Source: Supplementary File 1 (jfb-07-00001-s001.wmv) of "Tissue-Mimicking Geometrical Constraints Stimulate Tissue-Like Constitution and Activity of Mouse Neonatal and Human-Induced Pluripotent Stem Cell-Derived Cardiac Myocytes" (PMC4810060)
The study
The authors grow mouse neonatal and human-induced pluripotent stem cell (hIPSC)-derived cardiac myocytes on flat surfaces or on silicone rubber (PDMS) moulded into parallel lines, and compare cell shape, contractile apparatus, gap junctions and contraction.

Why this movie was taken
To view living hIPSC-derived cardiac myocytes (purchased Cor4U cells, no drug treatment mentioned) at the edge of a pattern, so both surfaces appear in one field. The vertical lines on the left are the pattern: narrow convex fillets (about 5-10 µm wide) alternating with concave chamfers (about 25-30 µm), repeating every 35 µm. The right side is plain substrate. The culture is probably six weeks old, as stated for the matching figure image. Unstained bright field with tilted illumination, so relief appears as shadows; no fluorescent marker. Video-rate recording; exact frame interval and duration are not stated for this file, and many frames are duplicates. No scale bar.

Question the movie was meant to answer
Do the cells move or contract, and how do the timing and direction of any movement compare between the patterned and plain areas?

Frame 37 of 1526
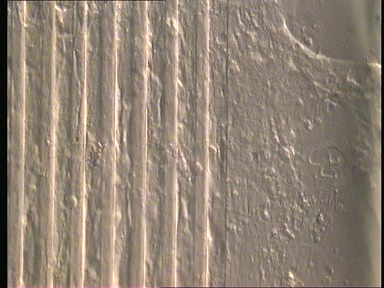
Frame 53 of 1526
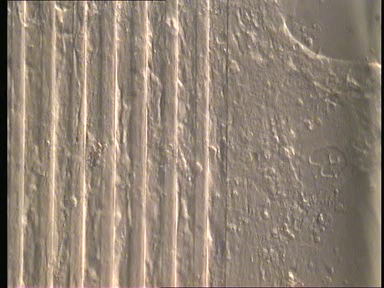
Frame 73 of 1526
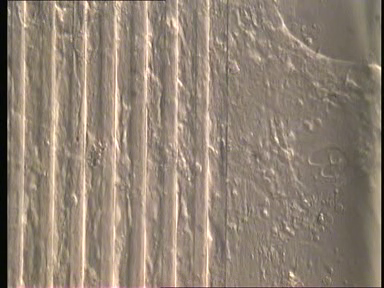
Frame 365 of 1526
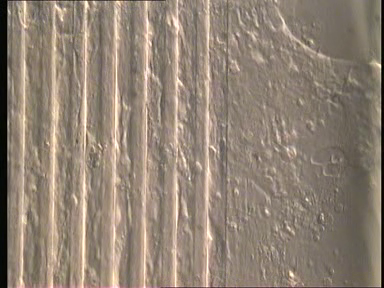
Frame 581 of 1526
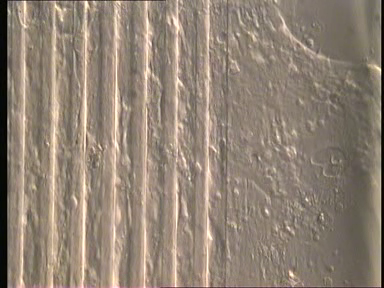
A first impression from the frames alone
A single slow local pull of the sheet begins late in one beat and ends by the next. Seen: in the kymograph the far-margin tissue makes one smooth, dome-shaped excursion of about 8 µm from about frame 376, holds until about 403, and creeps back. It is larger and much slower than any beat there, and occurs once in 21 beats. It starts about 26 frames after the onset near 350, when the other beats are in their second phase. The groove cells stay at rest and the next beat arrives near 425 on time. Established: calcium overload or early re-release can cause an aftercontraction that does not spread, and non-myocytes can contract slowly. Inference: this could be a local aftercontraction or sustained contracture of cells at or beyond the field edge that failed to excite the coupled tissue. A mechanical tug from an edge, wall or detaching flap is equally open. Confidence is high in the event and low in its cause.

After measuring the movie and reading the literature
One slow local pull alters later local beats
In a sheet of beating human heart cells, one edge region made a single slow pull that the rest of the tissue did not join, and in all 15 later beats measured that region moved differently, drifting part of the way back to normal.

What cannot be tested comes first. This is one event in one movie, its source is at or beyond the frame edge, and no calcium, voltage or force was recorded. The cause is therefore inferred.

Heart-muscle cells grown as a connected sheet normally beat together, and here the grooves and the plain area start each of 21 beats within about one frame of each other. In one of the 21, tissue at the upper-right margin is drawn slowly up and right by about 8 px (9.5 µm), stays there, and relaxes until the next beat. The largest such movement outside the event is 0.8 px. It fades with distance and is absent from the grooves, so it is not stage motion. The first reader's observation holds, except that the beat departs from its predecessors near frame 365 rather than 376.

Measuring every beat showed an aftermath the first reader did not list. Before the event the margin swings back to rest in the middle of each beat, as if local cells pull against the main sheet. In 15 of 15 later beats this return is weaker than in any of the 4 earlier beats, at six points near the margin; at a more distant point it is so in only 8 of 15. The change opposes the direction of the event in 93% of 56 patches and is absent from the grooves. It shrinks steadily at five points, poorly at the free edge, and is not complete when the movie ends.

The missing part has the shape of a twitch, peaking 12-15 frames into the beat, close to the phase at which the event beat departs from the others. Scaling the old beat does not reproduce the new one near the margin (29-77% unexplained). This favours a local contraction followed by weaker local force over uniform softening. Against it, the first peak of each later beat is also larger, the resting position drifts by about 0.3 px, and a changed attachment or uneven softening could alter the shape of a beat. I put the active reading at about 50%; a true aftercontraction is only one form of it.

All five source figures were opened. In them and in the passages read neither the pull nor its aftermath appears. The nearest paper opened, PMC9299844, explains multiphasic motion by unequal cells pulling on one another; aftercontractions are known under drugs. What is left as new is one local pull followed by 15 altered beats. A wider field with calcium imaging and traction force would decide between weaker contraction and altered stiffness or attachment.

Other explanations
1. Mechanical tug: a flap or tether at the step yields and re-attaches, or the attachment changes (about 25%). SEEN FOR: early peaks larger in 15 of 15 beats at three margin points; small drift of rest position; poorly focused steep margin; the paper says aged ensembles lose surface contact. AGAINST: rest returns to within about 0.3 px, smooth dome, onset at a fixed phase of a beat. A changed attachment could change beat shape as well as size, so the waveform test does not exclude it.
2. Active pull, but the aftermath is softening of stretched cells. This concerns the aftermath only. FOR: transient stretch softens cells with recovery over minutes (PMC2917357); larger early peaks. AGAINST: the scaling test above, which covers uniform linear softening only; nonlinear or uneven softening remains open.
3. Slow contraction of a non-myocyte (about 15%). FOR: slow shape. AGAINST: periodic myofibroblast contractions are described as about 400 nm with calcium periods of 65-84 s (PMC3653915), against 9.5 µm here; a beat-locked component is altered.
4. Fluid, handling, focus, splice or codec artefact (about 5%). AGAINST: grooves unmoved, smooth multi-frame course, lasting local aftermath.
5. Off-frame tissue on its own slow rhythm (about 5%): no second event is seen.

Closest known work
Nearest, PMC9299844 (opened, passages read): hiPSC-cardiomyocyte monolayers on rigid surfaces show multiphasic local motion although action potentials are uniform, attributed to unequal cells pulling on one another. Same: the ordinary two-hump margin beat. Differs: a steady pattern; the passages read describe no single slow pull and no gradual return. Left as new: the single event and the 15-of-15 altered beats after it.

PMC4160570 (opened, passages): drug-induced aftercontractions in rat engineered heart tissue, abolished by RyR2 or sodium-calcium-exchanger inhibitors. Same: extra contraction in relaxation. Differs: drug-induced, whole tissue, no such aftermath in the passages read.

PMC5742250 (opened, passages): aftercontractions scored in single adult human myocytes; cites a 1968 paper on long-lasting aftercontractions that I did not read.

PMC2917357 (opened, passages): a 4 s stretch cuts smooth-muscle traction by about 70% and stiffness by about 50%, recovering over 5 min. Same: abrupt loss, slow recovery. Differs: imposed stretch, single non-cardiac cells.

PMC3653915 (opened, passages): small periodic myofibroblast contractions.

PMC5807060 (not opened; abstract opening): cardiac plus slow non-muscle myosin contractions in cardiomyocytes.

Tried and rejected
- Stage or camera shift: rejected, grooves unmoved.
- Rhythm reset: event interval 74.7 frames lies between 75.2 and 71.9. The shorter intervals afterwards (about 71-73) are close to the first interval (72.8); no claim made.
- Large permanent slip: rest position returns to within about 0.3 px; a small drift remains.
- Aftermath as a template artefact: persists with each beat's own rest frame.
- Uniform linear softening: scaling leaves 29-77% of the new waveform unexplained at the four nearest points; at the loop and plain mid points, where little changed, scaling fits well (10% and 2% unexplained), so the test is informative only near the margin.
- Source location: not claimed; fits failed or rest on poor tracking, and dense flow at 391 gave implausible vectors near the corner.
- Lower-right margin track too noisy to use.
- Seconds: file frame interval unknown, so frames and beats are used.
- A check output was cut before its groove lines; the groove control rests on checks.

